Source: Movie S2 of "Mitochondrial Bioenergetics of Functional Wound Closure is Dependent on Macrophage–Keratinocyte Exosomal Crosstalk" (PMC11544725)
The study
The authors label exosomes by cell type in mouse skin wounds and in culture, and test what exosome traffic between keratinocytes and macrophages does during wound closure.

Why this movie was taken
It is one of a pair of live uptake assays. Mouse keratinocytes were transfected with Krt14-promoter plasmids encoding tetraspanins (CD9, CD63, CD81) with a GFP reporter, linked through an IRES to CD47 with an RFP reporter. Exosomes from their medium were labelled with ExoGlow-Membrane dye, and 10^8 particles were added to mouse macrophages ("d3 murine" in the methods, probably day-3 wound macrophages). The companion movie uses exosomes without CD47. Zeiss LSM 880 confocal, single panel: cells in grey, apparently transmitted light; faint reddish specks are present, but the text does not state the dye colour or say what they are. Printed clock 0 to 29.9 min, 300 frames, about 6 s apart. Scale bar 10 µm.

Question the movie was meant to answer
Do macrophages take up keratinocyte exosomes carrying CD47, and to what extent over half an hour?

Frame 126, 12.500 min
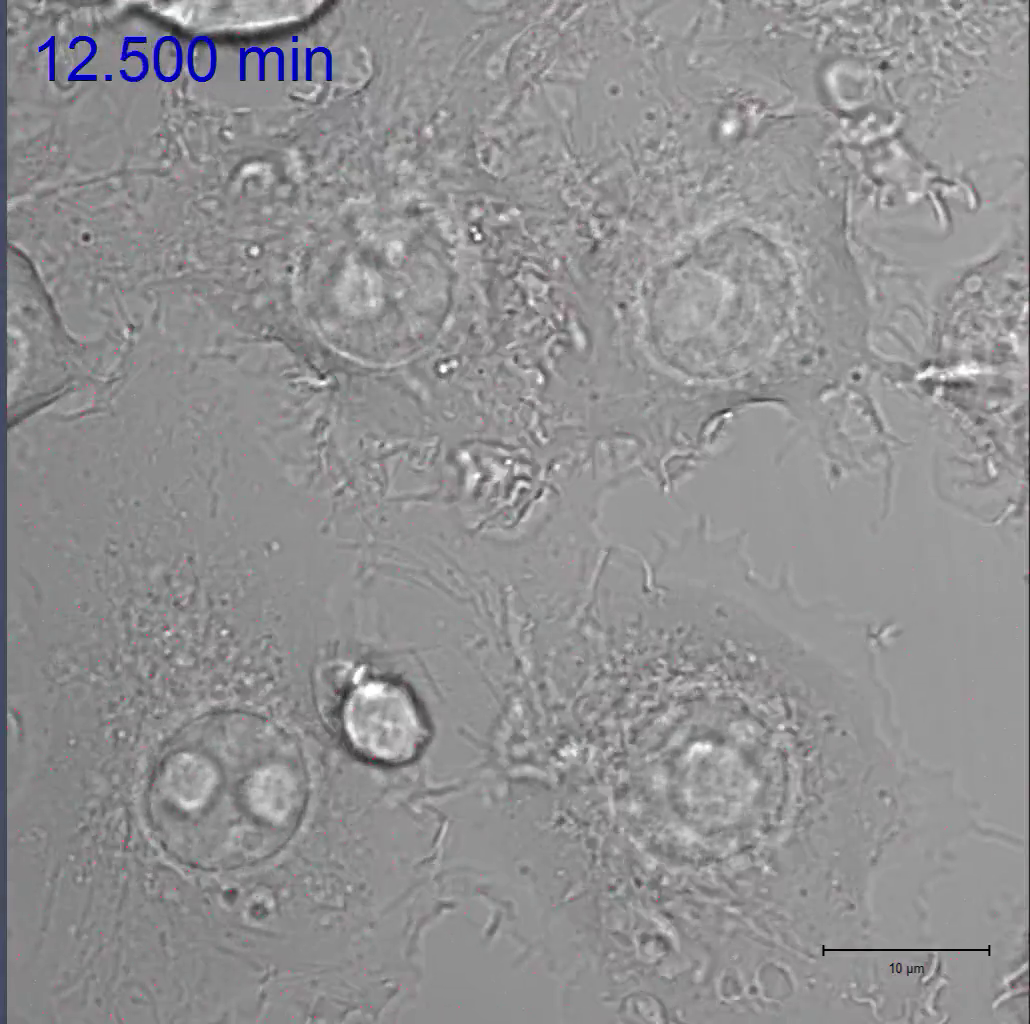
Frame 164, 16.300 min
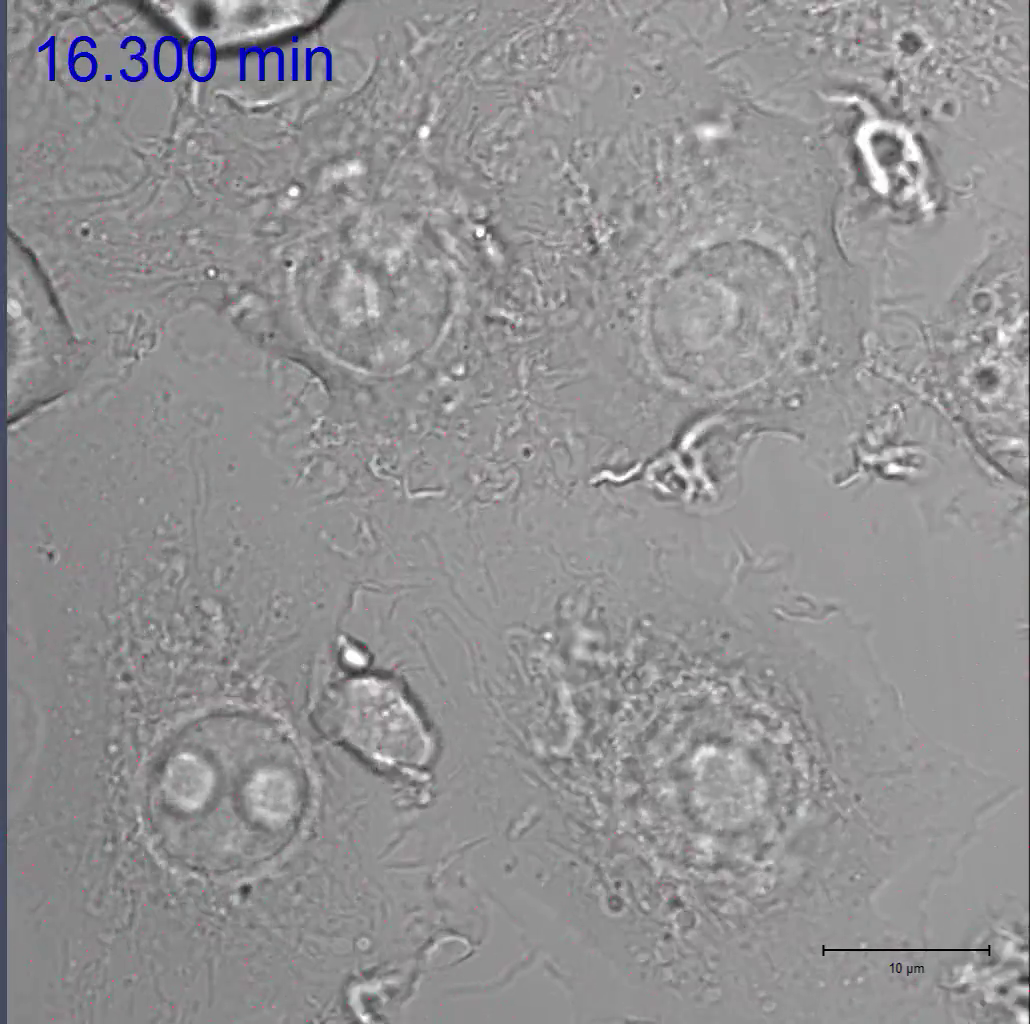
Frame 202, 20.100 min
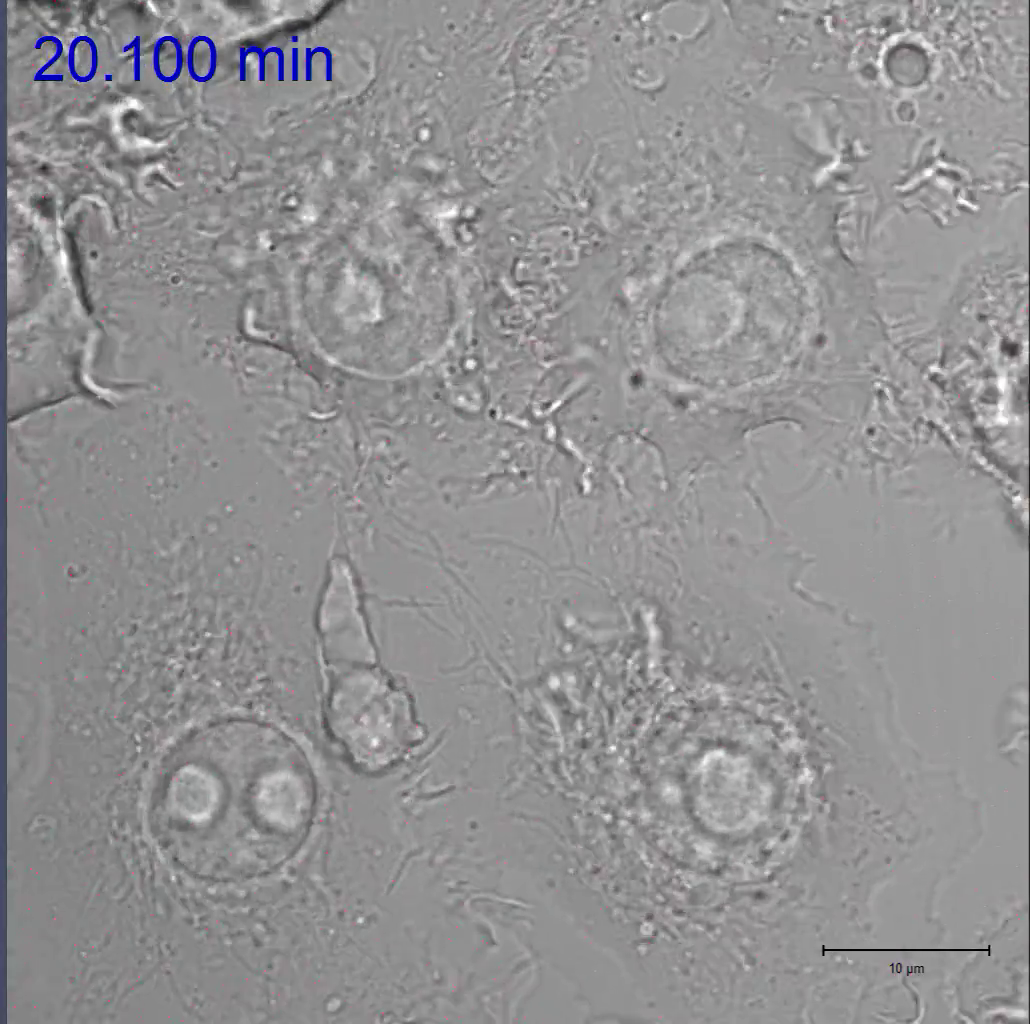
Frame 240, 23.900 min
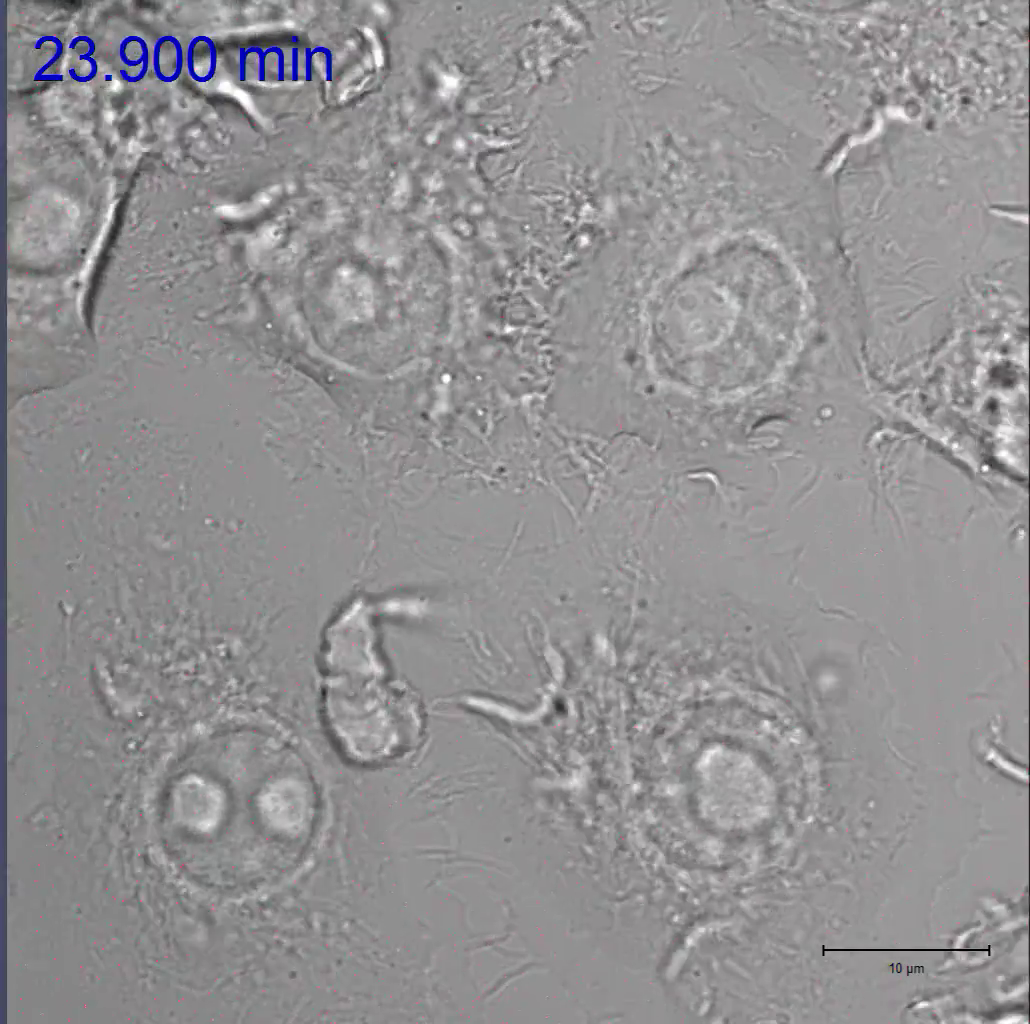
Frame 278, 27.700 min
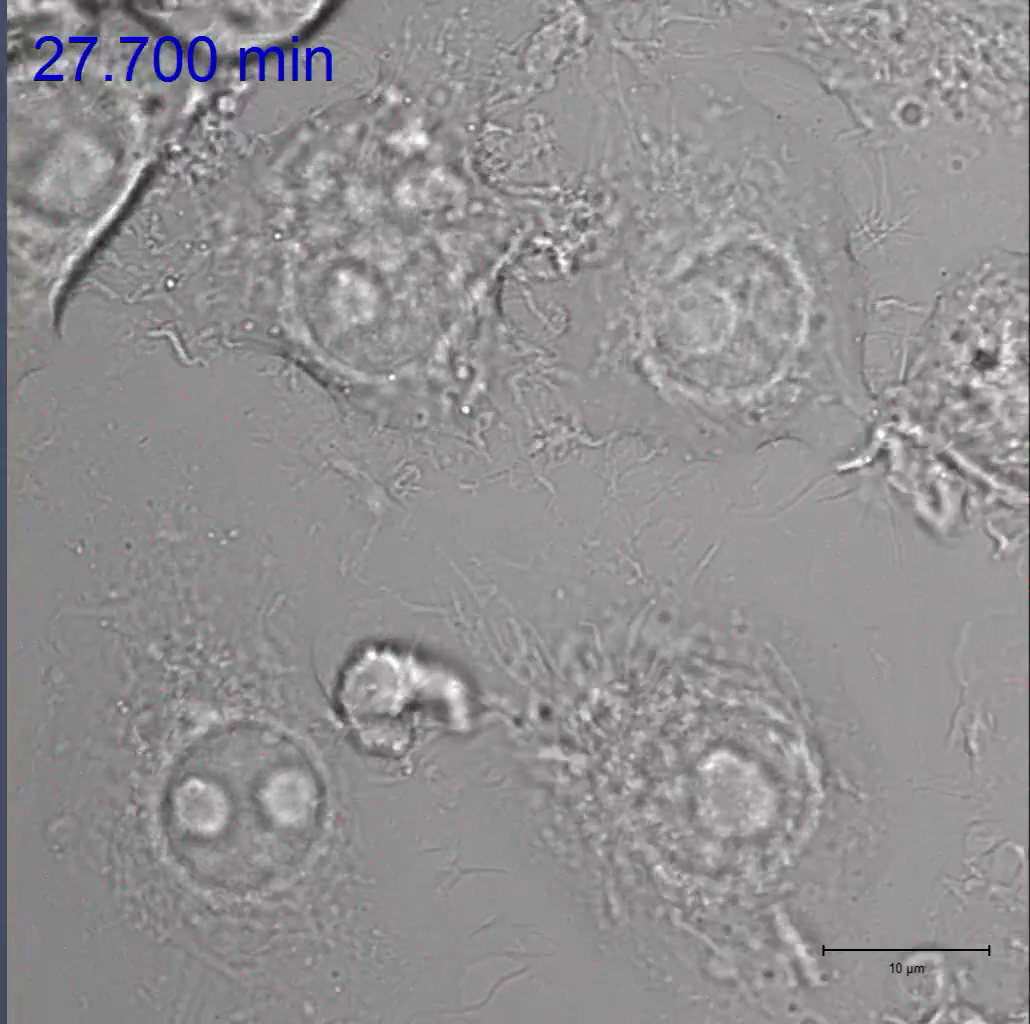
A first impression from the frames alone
A macropinosome candidate seems to lose volume at a nearly constant rate although its surface shrinks several-fold. Seen: the vesicle stays sharp and round as it shrinks. The earlier notes measured about 3.2 µm at 18.3 min, 2.8 at 20.1, 2.0 at 22.2 and 1.3 at 23.1. Calculated for spheres, this is about 17.2, 11.5, 4.2 and 1.2 µm³, so the losses are about 3.2, 3.5 and 3.4 µm³/min. Surface area falls about six-fold over the same time, so efflux per unit membrane would have to rise. Known: macropinosomes shrink as ions and water leave, and tubules remove membrane. Inference: a fixed number of channels or transporters may set total outflow and stay in the vacuole while other membrane is removed. Surface-limited efflux at constant density would instead slow in volume terms. Against generality, a smaller vesicle in the same cell (about 1.3 to 1.0 µm, 27.7-29.9 min) loses only about 0.3 µm³/min. Four points and a diameter error of a few tenths of a micrometre make this a lead, not a law.

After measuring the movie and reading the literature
One macrophage vacuole shrinks near-linearly in volume
One fluid-filled vacuole in a macrophage swelled and then shrank over about five minutes, its estimated volume falling roughly in a straight line, but this is one vacuole, the exact law depends on which optical edge is measured, and the cause was not tested.

The mechanism proposed by the first reader could not be tested here: there is no depth, fluid label, membrane marker or inhibitor, and the law was resolved in one vesicle.

A ruffle in the upper right cell collapses and leaves a cluster of touching vesicles. One becomes a large clear vacuole, which I measured in 61 consecutive frames. It first swells, from 2.6 to 3.35 µm, a step the first reader missed. A shrinking neighbour touching it loses 2.8 µm³ while it gains 7.2, so that neighbour supplies at most about two fifths; fusion, rounding or water entry may add the rest. The vacuole then shrinks to about 1.3 µm in 4.6 min, becoming angular and leaving a dark remnant.

With the steepest edge, volume falls close to a straight line: exponent 2.94, where 3 is constant volume loss. Exponential decay and constant flux per membrane area fit worse with all three edges over the full span. But the inner dark ring gives an exponent near 1.8, meaning roughly constant loss of area, and the halo 3.6. Correcting the steepest edge for drifting focus moves it to 3.5. The steepest edge was the least biased in a simple simulation, so I lean towards near-linear volume loss, not a law. If the vacuole is flattened, the law changes.

Loss rates in successive segments are 3.9, 2.5 and 4.2 µm³/min. This variation is not beyond correlated measurement noise, so neither perfect steadiness nor a pause is shown. Outflow per unit area about doubles with edge or dark ring, which agrees with the reader's arithmetic but not specifically with retained channels: acidification, channel delivery or fluid leaving in tubules could do the same.

Other vesicles do not generalise it. Of five measured well, two lost volume fast and three, including one in another cell, lost 0.2 µm³/min or less. The second fast one is too short a record to tell the laws apart. They overlap the large vacuole's size only in its last, worst-resolved frames. The Movie S1 candidate was not measurable.

The source paper reports only exosome fluorescence from these movies. Shrinkage of macrophage macropinosomes by sodium and chloride efflux is established, and a published model already omits changes in transporter number. What remains is one finely sampled example. Many dextran-filled macropinosomes in 3D, with membrane marked and channels or tubulation blocked, would decide.

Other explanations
1. Constant membrane-area loss (n=2). About 30% as the better law. For: dark ring; midpoint n about 2.2-2.7 over the offsets tried. Against: edge delta-AIC 5.2; edge area loss rises late (-5.2 to -7.2 µm²/min).

2. Varying loss that only averages to a line. About 35%. For: segment rates 2.5-4.2 µm³/min; ruffle contact and deformation at 207-210. Against: not beyond autocorrelated noise (p 0.19 dark, 0.42 edge, 0.92 halo); dropping 201-213 leaves edge n at 3.02.

3. Focus drift. Contributes (wider fringes after 212), under 5% as whole cause. In the synthetic disc and sphere the edge was 0 to 0.35 µm too small and the dark ring up to about 1.4 µm too small; that simple defocus model is not the real optics.

4. Flattened vesicle, so diameter cubed is not volume. Not excluded; no depth data.

5. Constant flux per area or exponential. Under 10% over the full span; not excluded for the early half.

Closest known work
Nearest: PMC9203271 (Zeziulia 2022), passages opened. Same: mouse macrophage macropinosomes, volume from radius as a sphere, shrinkage to about 20% between 5 and 15 min, TPC sodium and ASOR chloride efflux. Its model neglects insertion or removal of transporters over time, so a fixed transporter set is already a published assumption, and it reports resilience to copy number. Differs: in the passages read, mean volumes of many vesicles; no constant-volume-rate law. Its figures and Supplementary Note were not viewed, so the curve shape there is unchecked.
PMC9630563 (review), passages opened: efflux, crenation, tubulation; no single-vesicle law.
PMC8355319, passages opened: ruffles collide, neighbouring macropinosomes tubulate and fuse; no shrink law.
PMC8325962, passages opened: recycling tubules; no shrink law.
Freeman 2020 Science: cited only, not opened.
Left as new: one label-free 6 s time course with an edge-dependent exponent.

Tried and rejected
- A common rate for all vesicles, rejected: late vesicle 272-300, -0.17±0.03 µm³/min; nearby vesicle 205-230, -0.04±0.04; a lower-right cell's vesicle 136-154, -0.13±0.05.
- Touching neighbour 174-184: 1.81 to 0.87 µm, -2.56±0.17 µm³/min. Exponent 2.6 with interval 1.4-18 (n=2 and n=3 equal), so it cannot serve as a second case.
- Its fluid as the source of the swelling: it lost 2.8 µm³ while the large one gained 7.2 over the same frames, so at most about 39%.
- "Fits and starts": withdrawn as a claim (p=0.42 under autocorrelated noise).
- "Passed through similar sizes about twenty times faster": withdrawn. Only frames 231-232 (1.54, 1.30 µm) approach the small vesicles' sizes, and edges are poorest there.
- First neighbour run locked on to its centre and was discarded.
- Movie S1 vesicle: scatter 1.6-3.7 µm, -0.3±1.1 µm³/min; unusable, not a negative.

